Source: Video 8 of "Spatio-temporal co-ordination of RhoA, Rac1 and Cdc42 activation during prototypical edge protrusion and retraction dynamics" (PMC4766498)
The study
The authors put REF52 rat embryonic fibroblasts in a fibronectin-coated microfluidic chip, deliver pulses of a growth factor (PDGF) or a drug, and film the cell edge, the cytoskeleton and the activity of RhoA, Rac1 or Cdc42 with FRET biosensors.

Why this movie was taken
It is the RhoA recording for a pulse of Y-27632, an inhibitor of Rho kinase that lowers contractility. One serum-starved cell is imaged by epifluorescence. Left panel: emission ratio of the RhoA-2G FRET biosensor in colour code (range 1 to 1.29; warmer colours mean a higher ratio, i.e. more RhoA activity). Right panel: F-actin, labelled with Lifeact-mCherry, in inverted contrast (darker is more signal). The protocol is about 30 min before the drug, 30 min with it, and 30 min after washout, with a frame every 2 min. A red bar with the label "+ Y27632" at the right marks the pulse. Clock in hours:minutes, 00:00 to 01:28. Scale bar 10 µm.

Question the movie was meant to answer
How do the cell edge, F-actin and the level and location of RhoA activity behave before, during and after the drug pulse?

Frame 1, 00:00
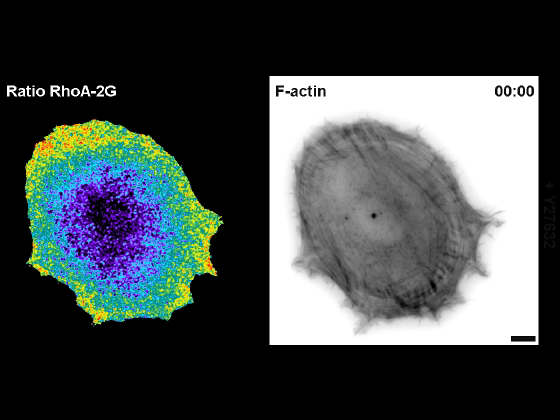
This fibroblast is a spread, adherent cell whose edge reflects a balance between actin polymerisation pushing the membrane out and actomyosin pulling it in. From other work, GTP-loaded RhoA at the membrane activates formins, which build actin filaments, and Rho kinase (ROCK), which raises myosin II activity by promoting light-chain phosphorylation and stabilises filaments through LIM kinase and cofilin. Y-27632 blocks ROCK, downstream of RhoA, so the pulse asks whether losing contractility feeds back on RhoA itself, and whether any change reverses on washout.

Before the drug, the serum-starved cell looks contractile and anchored. Lifeact marks bundles running around the periphery, with dense, short bundles near one end. On that side the margin forms concave arcs between pointed corners, as expected where a taut cortex is pulled inward between adhesions; the adhesions themselves are not labelled. The opposite end is smooth and convex.

RhoA activity is already graded: lowest over the cell body, higher around the rim, and highest along the convex end and at several corners. Active RhoA is probably concentrated near the edge, although the thick centre, with more inactive cytosolic sensor in the epifluorescence light path, could exaggerate the gradient. One frame cannot tell whether these edge zones are protruding or retracting.

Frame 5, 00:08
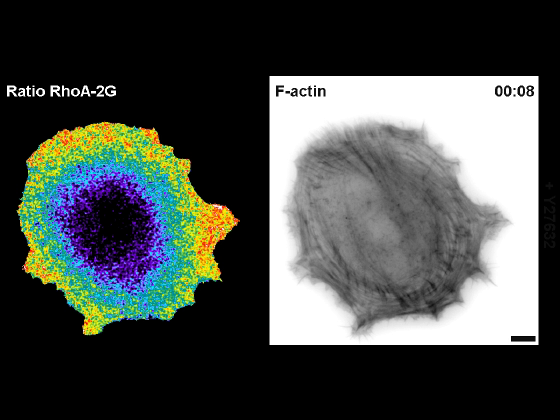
Still without drug, the fibroblast is protruding at discrete sites, and RhoA activity rises in several of them. The large lateral corner extends and broadens while its ratio climbs steadily to the top of the scale. The basal corner lengthens too, and new small points push out along the flank that was smooth. This partly answers the earlier question: some RhoA-rich zones are advancing. The concave basal arc between corners stays put with a low ratio, so high RhoA here does not simply mark retraction. In other migrating fibroblasts, RhoA is also active at protruding edges, probably through formin-driven actin assembly.

The rim-to-centre gradient steepens as the central ratio falls. Redistribution of active RhoA is possible, but flattening edges and a thickening centre could contribute.

Lifeact shows long bundles becoming clearer from the convex end inward, while the dense basal bundles soften. The pre-drug baseline is therefore drifting, and any Y-27632 effect must exceed this spontaneous remodelling.

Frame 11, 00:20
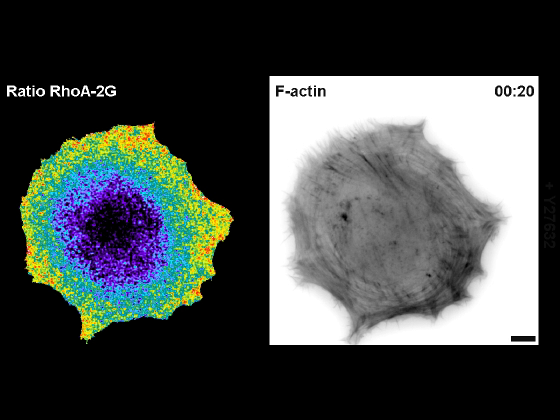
Still without drug, the fibroblast redistributes its edge rather than simply spreading. The shoulder of the convex end, already edging inward at 00:08 while RhoA-rich, withdraws by about 4 µm and leaves fine Lifeact-positive spikes, probably retraction fibres still attached to fibronectin. The neighbouring corner sharpens to a point and the basal corner draws out into a narrow tail, as if tension were focusing on fewer anchors.

The lateral corner stops advancing and blunts as its RhoA ratio falls gradually, while the margin beside it fills in. High RhoA activity therefore accompanied protrusion there but coincided with the onset of withdrawal at the shoulder, where it then declined as the edge moved in. It probably marks actively remodelling edge rather than one direction of movement. The low-ratio centre widens until about 00:12 and then shrinks, so the steeper gradient noted earlier was not a lasting trend.

Actin bundles fade over the cell body but thicken along the basal margin. Central actin puncta, a few of which were present from 00:00 and had faded by 00:08, become dense again from about 00:12 and gather into a cluster; they could be podosome-like or endocytic structures, but Lifeact alone cannot say.

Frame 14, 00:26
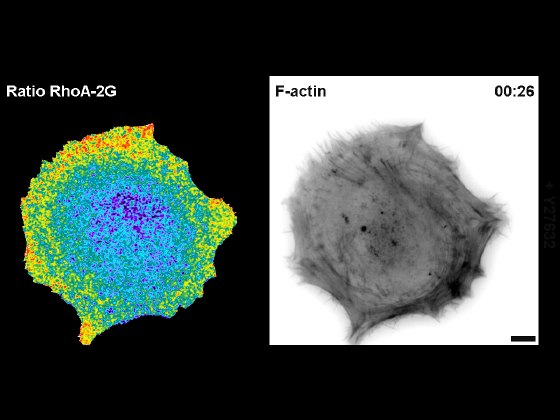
Still without drug, the fibroblast's RhoA pattern shifts while its outline barely changes. The ratio over the cell body rises through 00:22 and 00:24, then levels off, leaving a small low zone displaced toward the convex end. RhoA activity also rises in a band behind the convex margin, while the basal arc stays low, so activity is becoming more polarised along the rim. The convex edge keeps its fine spikes and hardly moves, so high RhoA here is not matched by clear protrusion or withdrawal.

The central rise could be real RhoA activation, but changes in cell thickness or focus could also contribute. It makes the cell-body ratio a poor baseline for judging Y-27632.

Actin bundles persist along the basal margin and gather into a denser patch beside its corners, consistent with sustained tension there. A scatter of dense puncta appears centrally at 00:26, after most of the ratio rise, so the puncta probably do not cause it.

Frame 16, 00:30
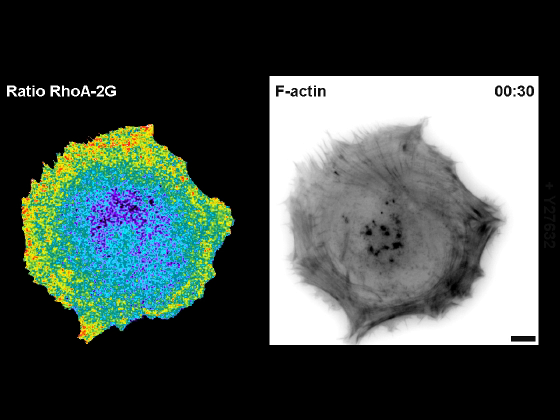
With the drug marker still off, the fibroblast keeps its tension-bearing architecture while remodelling actin centrally and at the convex edge. The central puncta gather by 00:28 and become fewer, larger, dense aggregates by 00:30. Such growth over minutes suggests local assembly or clustering, but their identity remains unclear. The low-RhoA zone becomes a crescent beside them, with no obvious RhoA peak over the aggregates.

At the convex shoulder, the membrane draws back between Lifeact-positive spikes, leaving a scalloped margin that fits local retraction between anchored points. Straight bundles converging inward from this end become clearer, consistent with tension, though force is not measured. RhoA activity falls modestly at the convex crest and lateral corner but rises in a band inside the basal-lateral margin, near thick actin bundles. The polarisation described at 00:26 is therefore already softening, so a comparable shift after Y-27632 could not be credited to the drug alone.

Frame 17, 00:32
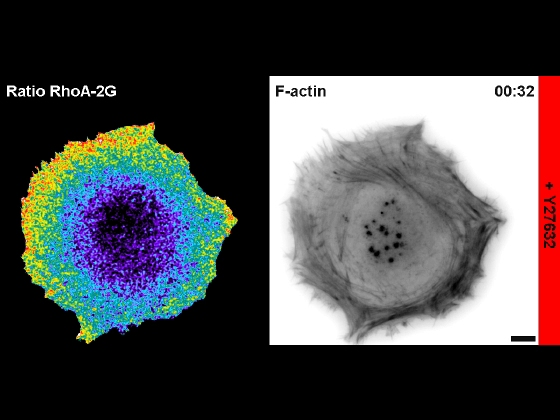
With Y-27632 now marked on, the fibroblast loses RhoA signal over its cell body within one frame, while its main actin bundles hold and its edge begins to creep outward. The ratio drops over a broad central zone and along the basal-lateral margin, but stays high along the convex rim and at the corner tips. The centre only returns to a level this cell already showed before 00:20, so its fall alone does not exceed the earlier drift; the speed is what stands out. ROCK acts downstream of RhoA, so the drug should not switch RhoA off directly; feedback from lost contractility is possible, and a focus or thickness change as the medium switches could contribute.

Lifeact still shows thick bundles along the lateral and basal margins, so tension-bearing actin has not collapsed. Yet thin tufts of membrane push out beyond the basal bundle, one of them already emerging at 00:30, and the gaps between spikes at the shoulder start to fill: the visible edge moves out by just under 1 µm on average, a first sign that inward pull is easing. The bundles converging from the convex end are replaced by curved ones skirting the cell body. The central aggregates become rounder and more separate, continuing a change that began before the drug.

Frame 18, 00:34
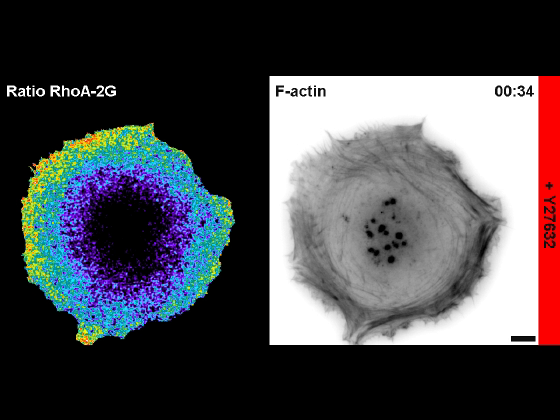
The fibroblast's RhoA signal keeps falling and the decline now reaches the whole rim: the floor-level zone fills most of the cell body, while the ratio drops most at the convex crest, the adjoining flank and the lateral corner, leaving small high patches on the convex margin and at the basal tip. The rim is now below anything seen before the drug, so this part of the fall, unlike the central one, exceeds the baseline drift. Its spread over two frames weakens the idea of a brief focus jump at the medium switch, though a thickness change in a relaxing cell remains possible. Because ROCK lies downstream, reduced tension may be feeding back onto RhoA regulators, but the movie cannot identify them.

Actin and edge begin to show the expected relaxation. The thick bundles near the convex end thin into fine arcs circling the cell body, while lateral and basal bundles persist. In other fibroblasts, central stress fibres depend more on ROCK than peripheral ones, which MLCK can sustain (PMC5694213). The cell is already spreading: its edge has moved out about 1.5 µm on average and its area has grown about 6% since 00:30, with ruffling membrane advancing past the still-intact basal bundle. Protrusion therefore starts while RhoA activity is low and before the peripheral bundles have gone. The central aggregates persist, so early ROCK inhibition does not dissolve them.

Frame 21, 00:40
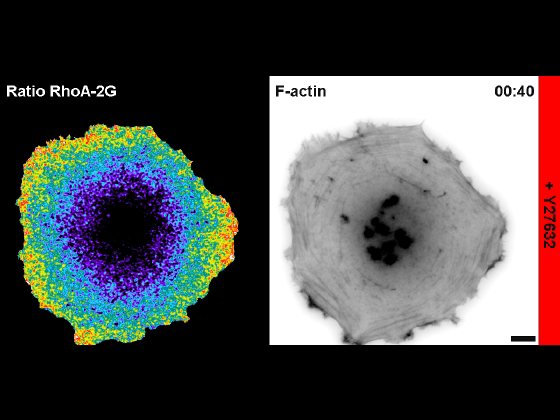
The fibroblast is now losing its contractile actin while its edge keeps protruding and RhoA activity returns to the rim. The lateral and basal bundles thin from 00:36 and are largely replaced by fine arcs by 00:40. Peripheral bundles therefore also depend on ROCK here, only disassembling later, which weakens the MLCK explanation offered at 00:34.

With less inward pull, the convex shoulder advances among its spikes by up to 5 µm, the lateral corner broadens into a blunt lobe, and nearby concave margins fill in. Small Lifeact-dense patches along the edge are probably ruffles, where actin assembly continues without ROCK.

RhoA activity starts to recover at 00:36 along the lateral lobe and basal margins, where it had fallen furthest, while the convex crest is only then at its lowest. By 00:40 the lateral lobe shows the strongest rise, and the lobe and convex shoulder are among the most active parts of the rim, while the centre stays near the floor. The fall at the rim was thus transient. Edge advance had already begun during that fall, so the RhoA rise follows the start of protrusion rather than triggering it. RhoA could be activated by Rho-GEFs released from negative feedback and act through formins in these protrusions, but the movie cannot test this. The central aggregates enlarge and merge, so their growth does not require strong ROCK activity.

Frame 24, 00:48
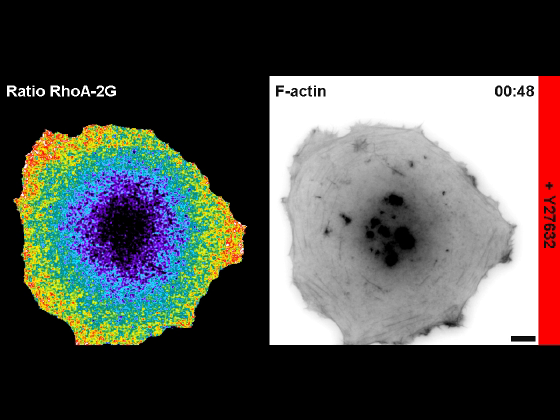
With ROCK still inhibited, the fibroblast builds RhoA activity around its rim well beyond the first rebound, while its remaining contractile bundles keep fading. The RhoA ratio climbs steadily to the top of the scale at the convex shoulder and lateral lobe, and the floor-level centre shrinks. Lifeact haze over the cell body deepens slightly, so a thinning centre is an unlikely cause. High RhoA activity is therefore uncoupled from stress-fibre contractility, which fits feedback activation without the ROCK output, though pre-drug drift still limits that claim.

The lateral lobe and convex shoulder advance where RhoA is highest, probably through formin- or Rac-driven actin assembly. The edge does not spread evenly: concave margins persist between corners, and Lifeact-dense ruffles shift from one side of the basal end to the other.

The central aggregates separate into rounder bodies by 00:44, some growing and others shrinking. They are thus exchanging or reorganising actin, rather than simply merging as at 00:40, while smaller star-shaped clusters come and go nearer the periphery.

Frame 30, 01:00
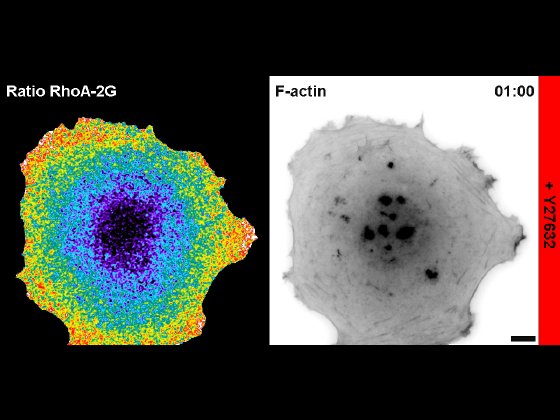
Late in the ROCK block, the fibroblast keeps protruding at selected sites, but edge advance no longer tracks where RhoA activity is highest. The flank between crest and lobe moves out most, by about 4-5 µm, behind Lifeact-dense ruffles that were already present at 00:48 and grow from about 00:52, yet its RhoA ratio is only moderate. The convex crest and the lateral lobe also advance with high RhoA, and the visible basal corner extends. The convex shoulder, with the highest ratio of all, stays put, and the margin beside it draws in slightly. High edge RhoA is thus neither sufficient nor the best predictor of protrusion here; Rac- or Arp2/3-driven assembly probably does much of the work in the ruffling flank. The arc between the lobe and basal corner deepens mainly because its ends advance while it stays put, so some line tension probably survives in the thin actin along it.

The floor-level centre shrinks until about 00:58, then grows slightly at 01:00, while the rim changes little. The RhoA rebound may therefore be approaching a new balance rather than rising indefinitely.

The larger central aggregates mostly shrink, yet a dense one appears toward the basal-lateral margin by 01:00, where only faint puncta lay at 00:58. Local actin assembly thus still works within minutes under ROCK inhibition, possibly through Arp2/3, though the structure's identity remains unknown.

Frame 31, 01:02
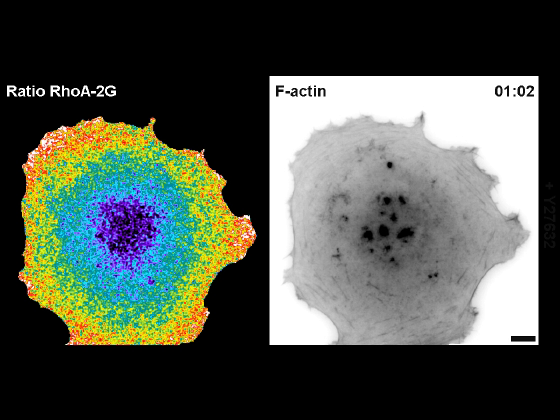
With the drug marker now off, the fibroblast raises its RhoA ratio across almost the whole cell within one frame: the floor-level centre contracts, and the rim brightens along the convex end, lateral lobe and basal margin. This mirrors the fall just after drug onset. If lost ROCK output alone kept RhoA high, washout should lower it, so a fast second response, or a thickness or focus change at the medium switch, must be considered.

Actin assembly also shifts quickly. The dense ruffles on the lateral lobe and neighbouring flank mostly disperse, leaving a thin, pointed lobe that has not retracted. In other cells, ROCK signalling restrains Rac-driven protrusion, so returning ROCK activity could be responsible, although these ruffles already came and went during the block. The new basal-lateral aggregate breaks into two small puncta, and several central ones shrink, so these structures disassemble within minutes too. Thick contractile bundles have not returned, so contractile recovery is not yet evident.

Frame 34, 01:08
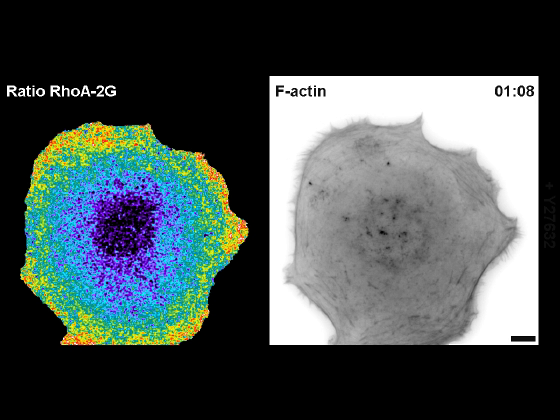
The fibroblast is regaining contractility as ROCK inhibition lifts, and its RhoA activity now falls. The rim ratio is already lower at 01:04 and continues down, mostly along the convex shoulder and adjoining side, while the floor-level centre expands. The rise at 01:02 was therefore brief, and the later fall supports the feedback idea questioned there: restored ROCK output probably damps RhoA activation. Residual high RhoA persists at the convex crest, the lateral lobe and basal corners.

Actin bundles return along the basal-lateral arc and converge on the lateral lobe by 01:06, thickening by 01:08. The lobe tip draws back and narrows, and the convex shoulder pulls in, leaving Lifeact-positive spikes that are probably retraction fibres. Retraction thus accompanies falling RhoA, so tension apparently recovers through ROCK rather than through more RhoA.

The large central aggregates shrink one after another into small puncta, with the last big one gone by 01:08. Returning contractility may destabilise them, although they first formed before the drug.

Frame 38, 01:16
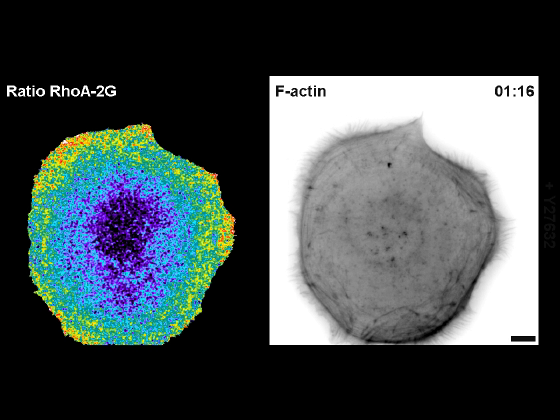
The fibroblast is now contracting as a whole, probably because released ROCK again drives myosin II. RhoA activity at the rim is no higher than before the drug and still falling, so renewed ROCK output rather than excess RhoA is the likelier cause. The lateral lobe blunts, the corner opposite it and the basal corners withdraw, and from 01:12 the margin pulls in to a rounder outline, trailing a dense fringe of probable retraction fibres. Only the pointed crest corner holds firm, presumably on strong adhesions.

Actin reassembles chiefly at the periphery: thick bundles stack along the basal margin and lateral flank, strongest by 01:14-01:16, while few long bundles cross the centre. This retraction is more extensive than any pre-drug withdrawal, but it starts from a more spread cell, and the spread area is still about a tenth above its pre-drug value. So far it is a recoil toward the earlier state, not evidence of overshoot.

RhoA activity first sharpens on the flank between crest and lobe at 01:10-01:12, then falls as that edge smooths and retracts. Small peaks remain at the lobe, crest corner and convex shoulder, and the low central zone lengthens toward the basal end. This fits renewed negative feedback, though thickening of the contracting cell could contribute.

Central puncta persist, and one near the crest enlarges, so contractility does not simply dissolve them.

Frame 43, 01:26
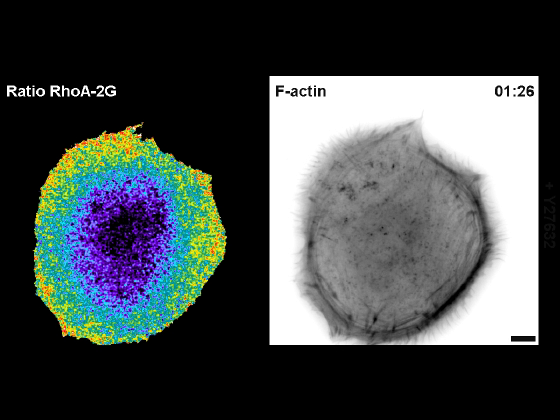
The fibroblast keeps contracting at nearly the same pace, about 0.25 µm per minute on average, and consolidates its peripheral actin into a tension-bearing ring. Along the lateral and basal margins, scattered bundles merge into a thick, nearly continuous band, and short, dense radial rods mark probable adhesion-linked ends. Retraction shifts toward the convex shoulder, which draws in fastest, and the lateral margin, leaving more probable retraction fibres, while a corner between crest and lobe sharpens, presumably around an anchor. Lifeact shows that the crest corner still holds; its apparent loss in the ratio panel is probably thin membrane dropping out.

RhoA activity eases at the shoulder until about 01:22, then rises along the convex rim and lateral flank by 01:24-01:26, while the low centre broadens. The rim fall noted at 01:16 therefore did not continue: RhoA is repolarising outward alongside recovered contractility, so simple negative feedback is not enough. Cell-body thickening could still exaggerate the gradient.

Central puncta mostly fade, while new actin clusters assemble behind the shoulder from about 01:20, so restored contractility relocates rather than abolishes such assembly.

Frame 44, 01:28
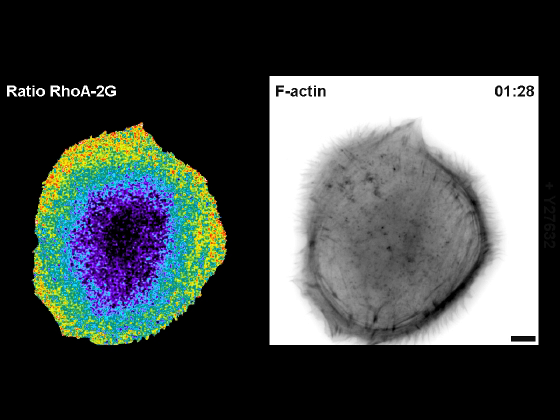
The fibroblast gives way at one of its remaining anchors while its tension ring holds. The corner between crest and lobe, which had stood out since about 01:16, rounds off within one frame and leaves Lifeact-positive spikes, probably retraction fibres. The peripheral bundles now run more smoothly from crest to lobe, as expected if adhesion there yielded to actomyosin pull. That anchor held for roughly ten minutes of contraction, whereas the crest corner persists and reappears in the ratio panel, supporting dropout of thin membrane at 01:26.

RhoA activity rises modestly behind the convex crest and stays high along the lateral flank, while the centre remains near the floor. Edge RhoA thus coexists with strong contractile actin, as at 01:26. The actin clusters behind the shoulder also persist.

By the end, contractility has apparently recovered: spread area is within a few percent of its value just before the drug and the rim RhoA ratio is back in its pre-drug range. The arrangement has not returned, because the cell is rounder and ringed by peripheral bundles. Without an untreated time course, drug rebound cannot be fully separated from spontaneous drift.

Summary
The fibroblast's edge reflects a balance between actin assembly pushing outward and ROCK-driven actomyosin pulling inward; RhoA feeds both, through formins and ROCK. Before the drug (00:00-00:30), the cell kept peripheral bundles, concave arcs between corners and a rim-high RhoA gradient, with an almost constant spread area, but its corners, central RhoA ratio and actin puncta drifted. With Y-27632, the RhoA ratio fell first in the centre (00:32), then along the rim (00:34), while the edge had already begun to spread. Contractile bundles thinned to fine arcs by 00:40, while RhoA activity recovered at the rim from 00:36 and climbed to about 00:56. Until 01:00 the lateral lobe, convex end and basal corner protruded, joined late by the ruffling flank between crest and lobe; visible spread area grew about 20%, an underestimate because the basal end leaves the field. After washout, the ratio rose briefly (01:02), then fell along the rim as bundles began returning (01:04-01:08). From 01:04 to 01:28 the cell retracted at a fairly steady pace, leaving probable retraction fibres, and built a thick peripheral actin band, while RhoA activity rose again along the convex rim and lateral flank from 01:24.

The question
The movie answers partly. It is clearest for actin and edge: bundles and corners persist at 00:30, the edge spreads from 00:32, bundles are largely lost by 00:40, and bundles return with retraction at 01:06-01:28. Spread area ends within a few percent of its pre-drug value, but the cell is rounder. RhoA activity stays highest near the rim throughout. During ROCK inhibition it dips (00:32-00:34), then rises at the rim above its pre-drug level; after washout it jumps, falls, then returns to the pre-drug range. The study's Rac1 and Cdc42 recordings show no comparable whole-cell jump at drug onset or washout, so the medium switch alone is an unlikely cause. However, in the study's PDGF recording another RhoA-2G cell lost much of its central ratio before any pulse, so central changes are not specific to the drug. Feedback from ROCK to RhoA is plausible, but thickness, focus and the lack of an untreated control prevent a firm causal answer.

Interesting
First, dense central actin bodies are present before the drug, enlarge two- to fourfold in total area during it, and shrink to small puncta within about 8 min of washout. Similar bodies grow under the drug in two companion recordings, so ROCK inhibition probably favours them without being needed to start them. They could be podosome-like or endocytic. I am confident of their turnover, not of their identity; image cortactin, Tks5 or clathrin, and inhibit Arp2/3.

Second, protrusion and edge RhoA are only loosely coupled. Spreading starts as RhoA falls; RhoA-rich margins advance most at 00:34-00:48; then the moderate-RhoA flank advances while the RhoA-richest shoulder stays put, and at 01:28 high RhoA lies beside contractile bundles. In a breast cancer cell line, ROCK restrains Rac1, and its inhibition gives several competing protrusions (PMC7380942), and Rac1 sensor signal rises at the edge in the study's Y-27632 recording, so Rac may drive much of the spreading. Confidence in the pattern is moderate, in the mechanism low; test with formin and Rac inhibition, a binding-dead sensor and a volume marker.

Third, washout retraction exceeds any pre-drug withdrawal but starts from a more spread cell and occurs with rim RhoA at or below its pre-drug level. It therefore looks more like recoil through restored ROCK than an overshoot driven by accumulated RhoA, although the peripheral band is new. Confidence is low to moderate; combine traction-force microscopy and phospho-myosin staining with mock medium switches and varied pulse lengths.

